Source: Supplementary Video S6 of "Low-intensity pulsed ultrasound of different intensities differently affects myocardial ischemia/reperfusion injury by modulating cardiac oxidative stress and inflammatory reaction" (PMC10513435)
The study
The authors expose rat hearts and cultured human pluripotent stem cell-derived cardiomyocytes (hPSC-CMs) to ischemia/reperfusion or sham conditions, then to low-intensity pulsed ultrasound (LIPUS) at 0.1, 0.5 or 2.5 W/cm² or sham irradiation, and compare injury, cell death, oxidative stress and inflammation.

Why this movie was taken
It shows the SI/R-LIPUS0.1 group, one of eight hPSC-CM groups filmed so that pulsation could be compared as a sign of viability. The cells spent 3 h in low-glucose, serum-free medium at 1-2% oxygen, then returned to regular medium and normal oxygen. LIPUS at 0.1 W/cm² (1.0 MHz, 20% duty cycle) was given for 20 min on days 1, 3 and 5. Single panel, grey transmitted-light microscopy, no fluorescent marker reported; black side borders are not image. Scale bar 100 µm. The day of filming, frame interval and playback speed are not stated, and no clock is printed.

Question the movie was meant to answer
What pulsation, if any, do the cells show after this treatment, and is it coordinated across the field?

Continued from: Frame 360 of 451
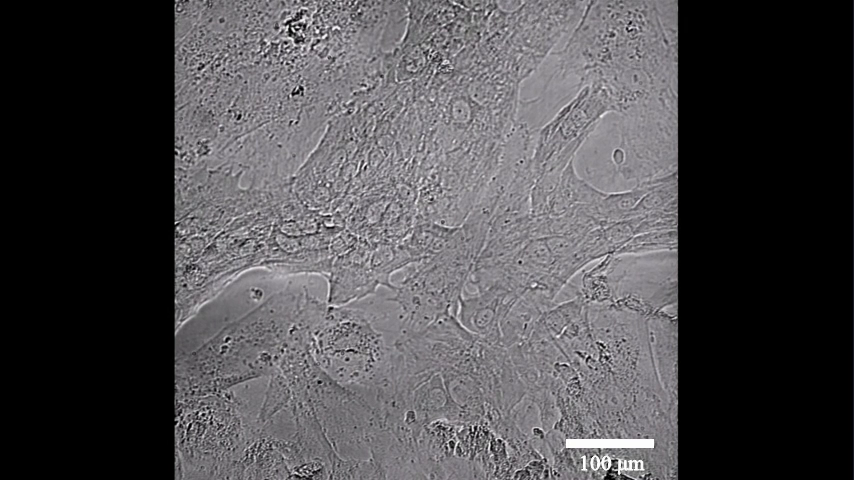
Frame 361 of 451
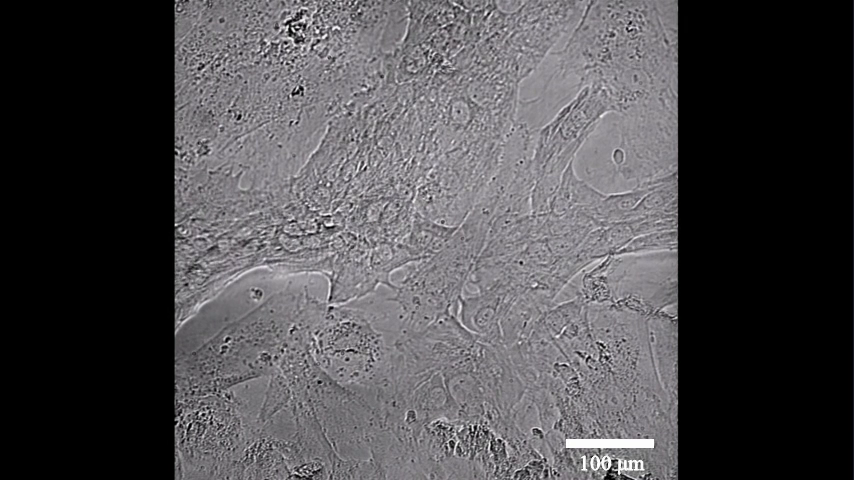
The cardiomyocytes discharge again, as expected, with rest giving way to shortening within one frame. In the arm above the lower arched gap, the granular clump has moved about 2.4 µm of its 4 µm stroke and smears along the arm, the ringed junction cell breaks up, and the outer end of the rounded-cell cluster has moved 2.5 µm, close to its full travel. This therefore catches shortening more than half-way through, as calcium release engages myosin. Gap debris and the flat cells below it stay sharp.

Granules near the top of the band shift, and a large nucleus well across the sheet moves about 1 µm and fades in the same step. The cells in the lower middle of the field move by a similar amount. The elongated cells beside the upper far-side gap have shifted about 0.5 µm, half of their usual stroke, so they take part but again lag. Such wide recruitment fits gap-junction coupling, though passive pulling remains possible.

This onset follows the last by 19 frames, and the six cycles since 249 average nearly 19, with every beat seen. The pacemaker has not paused.

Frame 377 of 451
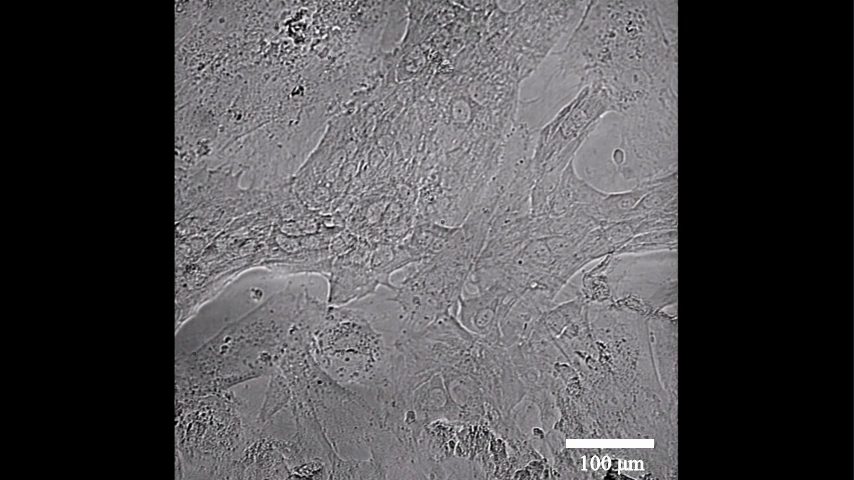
The cardiomyocytes complete the beat that began at 361 and return to rest, and different parts of the sheet let go at different times. By 363 the outer arm's clump is within 0.4 µm of rest, and the large nucleus across the sheet and the cells in the lower middle of the field are already home. The ringed cell where the arm joins the band is outlined again but still lies about 1.3 µm from its resting place. Granules deep in the dense band are about 1.5 µm off, on the opposite side from where they were during shortening. These settle by 367-369, after which little moves.

The interior swings across its resting place, so something still pulls on it after the arm and the cells across the sheet have released. Calcium clearance and cross-bridge detachment probably finish later there, with thickness, load or adhesion as possible reasons. The picture repeats from 363 to 366, so the lag cannot be timed exactly. Gap debris and the flat cells below it hold still. At 377 the arm is extended, and spacing of about 18-19 frames puts the next discharge near 379-380.

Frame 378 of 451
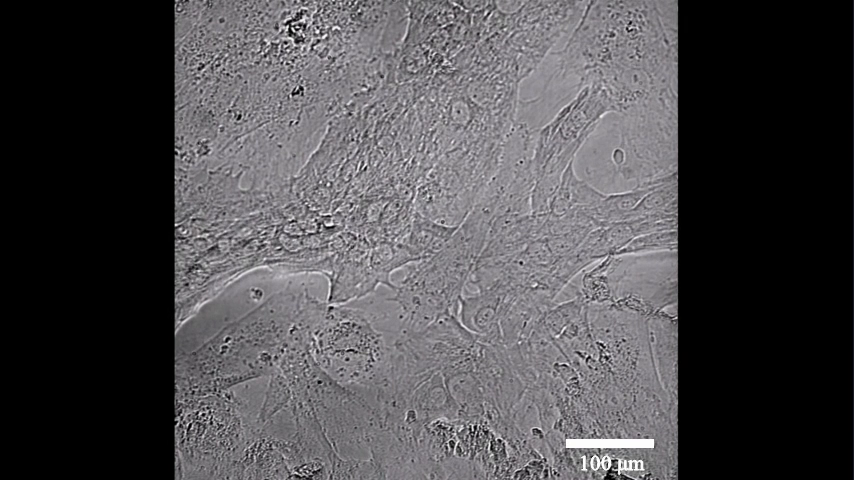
The cardiomyocytes fire again, and the resting sheet shortens within one frame. In the arm above the lower arched gap, the granular clump shifts about 3 µm toward the middle of the band, and the rounded-cell cluster narrows because its outer end moves nearly 3 µm while its inner end barely moves. The ringed junction cell breaks up, while gap debris and the flat cells below it stay sharp. Calcium-triggered myosin pulling fits this better than a focus change.

The band's upper free edge has drawn in by about 1.5 µm, its full movement, and the large nucleus well across the sheet and the cells in the lower middle of the field are fully displaced. The elongated cells beside the upper far-side gap have moved about 0.8 µm, most of their stroke. This frame therefore catches a later moment of shortening than 249 did, with the outer arm again the last to finish. Wide shared movement is consistent with coupling, though passive pulling remains possible.

This onset comes 17 frames after 361, within the 15-21 seen so far and close to the average, so the pacemaker is sustained.

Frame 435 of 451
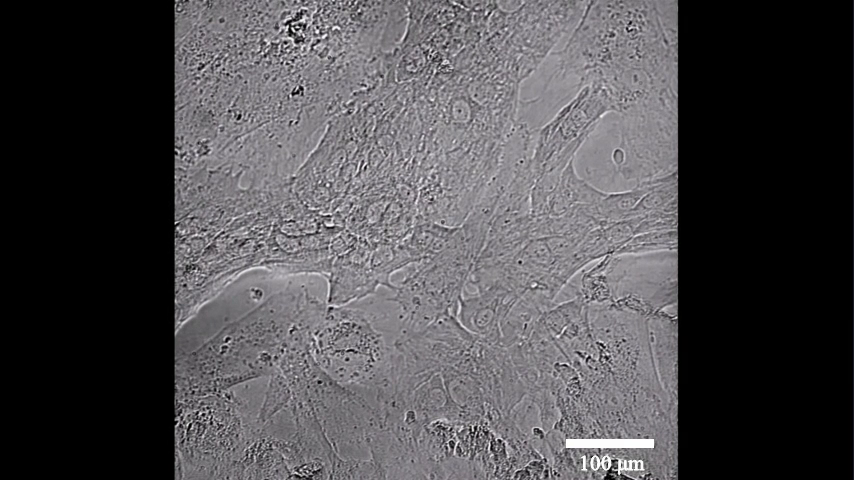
The cardiomyocytes relax from the beat at 378, fire twice more, and are at rest at the end of this stretch. In the arm above the lower arched gap, the granular clump stays pulled in until about 383 and is home by 385-387, with calcium probably cleared and myosin released from actin. It shortens again from 399, with full stroke at 400 and recovery by about 406, and from 418, with recovery by 423. At 397, 407, 416, 425 and 435 the arm is extended, between beats.

The onsets are 21 and 19 frames after their predecessors, so pacing goes on at the same average rate. In both beats the dense band, the cells well across the sheet, the elongated cells beside the upper far-side gap and the cells in the lower middle of the field start within a frame of the arm and recover with it over a few frames. Shared shortening and rest over so wide an area fit coupling, though passive recoil could contribute. The flat cells below the arched gap stay still, and the layer shows no contracture or detachment.

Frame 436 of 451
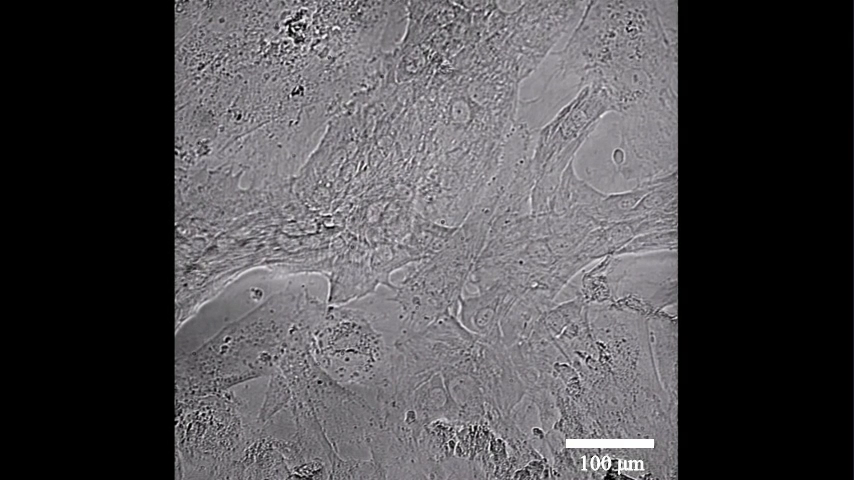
The cardiomyocytes discharge again, so the pacemaker is still active near the end of the movie. The arm above the lower arched gap blurs into streaks along its length and the ringed junction cell breaks up, as expected when calcium release engages myosin. The outer clump has moved only about 0.5 µm of its 4 µm stroke and the outer end of the rounded-cell cluster about 1 µm, so this is the earliest part of shortening. Gap debris and the flat cells below it stay sharp.

The large nucleus well across the sheet and the cells in the lower middle of the field are already about half-way through their smaller strokes, as is the upper free edge of the band. The elongated cells beside the upper far-side gap have barely started, with about 0.2 µm of movement. The outlying strands again come last, in the order seen at earlier onsets. Excitation spreading through gap junctions from nearer the middle of the sheet would produce this, though passive pulling and local stiffness are not excluded.

This onset comes 18 frames after the last. It is the twenty-fourth beat, and none is missing from the series.

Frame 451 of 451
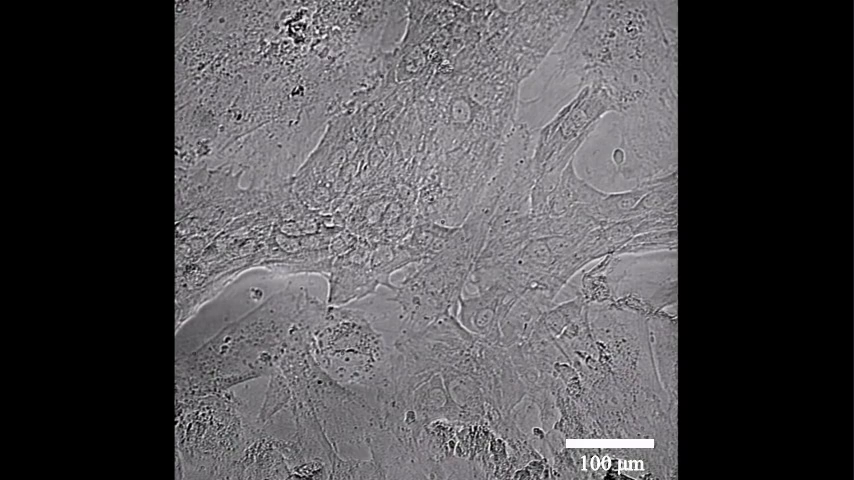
The cardiomyocytes complete this last filmed beat and settle into rest. The next new picture, at 438 and repeated to 441, already shows relaxation: the arm's clump is within about 1 µm of rest and the large nucleus across the sheet is most of the way back. Full shortening was therefore probably missed between pictures. The arm is home by about 442-443, and little moves from 446 to 451. Calcium clearance and cross-bridge detachment probably set this phase. No new discharge was due: the movie ends 15 frames after onset, short of the usual 18-19.

Overall, these cells beat 24 times at an even pace, reversibly and together, across the dense band and its arm, the cells beyond it, the elongated cells beside the upper far-side gap and a cluster in the lower middle of the field. Gap junctions are the simplest explanation, although conduction was not measured. The flat cells below the arched gap never join in. This supports viability of the beating cells, but it cannot show that ultrasound preserved it, since the injured cells filmed without ultrasound also beat throughout their movie.

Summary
These cardiomyocytes form a self-paced sheet: depolarization lets calcium in, the sarcoplasmic reticulum releases more, myosin shortens the cells, and calcium clearance lets them relax. That chemistry is known from other work; this movie shows only the movement.

The sheet beats 24 times, with onsets near frames 10, 28, 46, 63, 82, 102, 120, 138, 157, 175, 195, 213, 228, 249, 268, 286, 303, 324, 342, 361, 378, 399, 418 and 436. The average interval is 18.5 frames. Single intervals range from 15 to 21, but the movie repeats some pictures for two to four frames, so this scatter need not come from the cells. In each fully caught beat the outer arm slides 3-4 µm toward the middle of the band. Shortening is complete within about three frames, and recovery takes about four. At 451 the sheet is relaxed, with nuclei and granules at their frame 1 positions and no contracture or detachment.

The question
The cells pulsate repeatedly, reversibly and regularly, from the first frames to the last. No beat is skipped and no pause is seen.

The pulsation is coordinated over much of the field. The dense band, its arm, the cells beyond it, the elongated cells beside the upper far-side gap and a cluster in the lower middle start every beat within about a frame of each other. The flat cells below the arched gap do not move. Coupling is the simplest explanation, although passive pulling could contribute to small movements and conduction was not measured. Rate in beats per minute is unavailable without a frame interval. Any benefit of ultrasound needs a comparison across groups: the injured field without ultrasound also beats, about every 22 frames, and the uninjured sham field about every 34, if all were filmed and played at the same speed. One field per group cannot rank them.

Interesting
Parts of the sheet seem to shorten in order. In frames that catch an onset (82, 120, 175, 228, 249), a large nucleus well across the sheet is already at or near full displacement, while the arm's outer end has made only a quarter to two-fifths of its stroke and the elongated far-side cells no more than about a third. The order repeats, so confidence is moderate, but load and stiffness could also produce it. Voltage imaging at high frame rate would show whether excitation travels this way.

Relaxation is uneven. At 48, 288 and 363 the arm is nearly home while granules deep in the band lie about 1.5 µm off, on the far side of their resting place, settling within about six frames. Late calcium clearance, or pulling by neighbours that release at other times, could explain this. In other human stem cell-derived sheets, relaxation also started in one area, near the centre, although contraction began at several sites [PMC7511828]. Calcium imaging alongside displacement mapping, with SERCA partly inhibited, would test the cause.

The lower-middle cells beat, although they look flat and lie apart from the band. Their opposite sides move toward each other by 1-2 µm, which suggests that some of them contract and are not just dragged. The still cells below the arched gap may be non-myocytes, or myocytes that are uncoupled or injured. Staining for troponin T, vimentin and connexin 43 after filming would separate these.

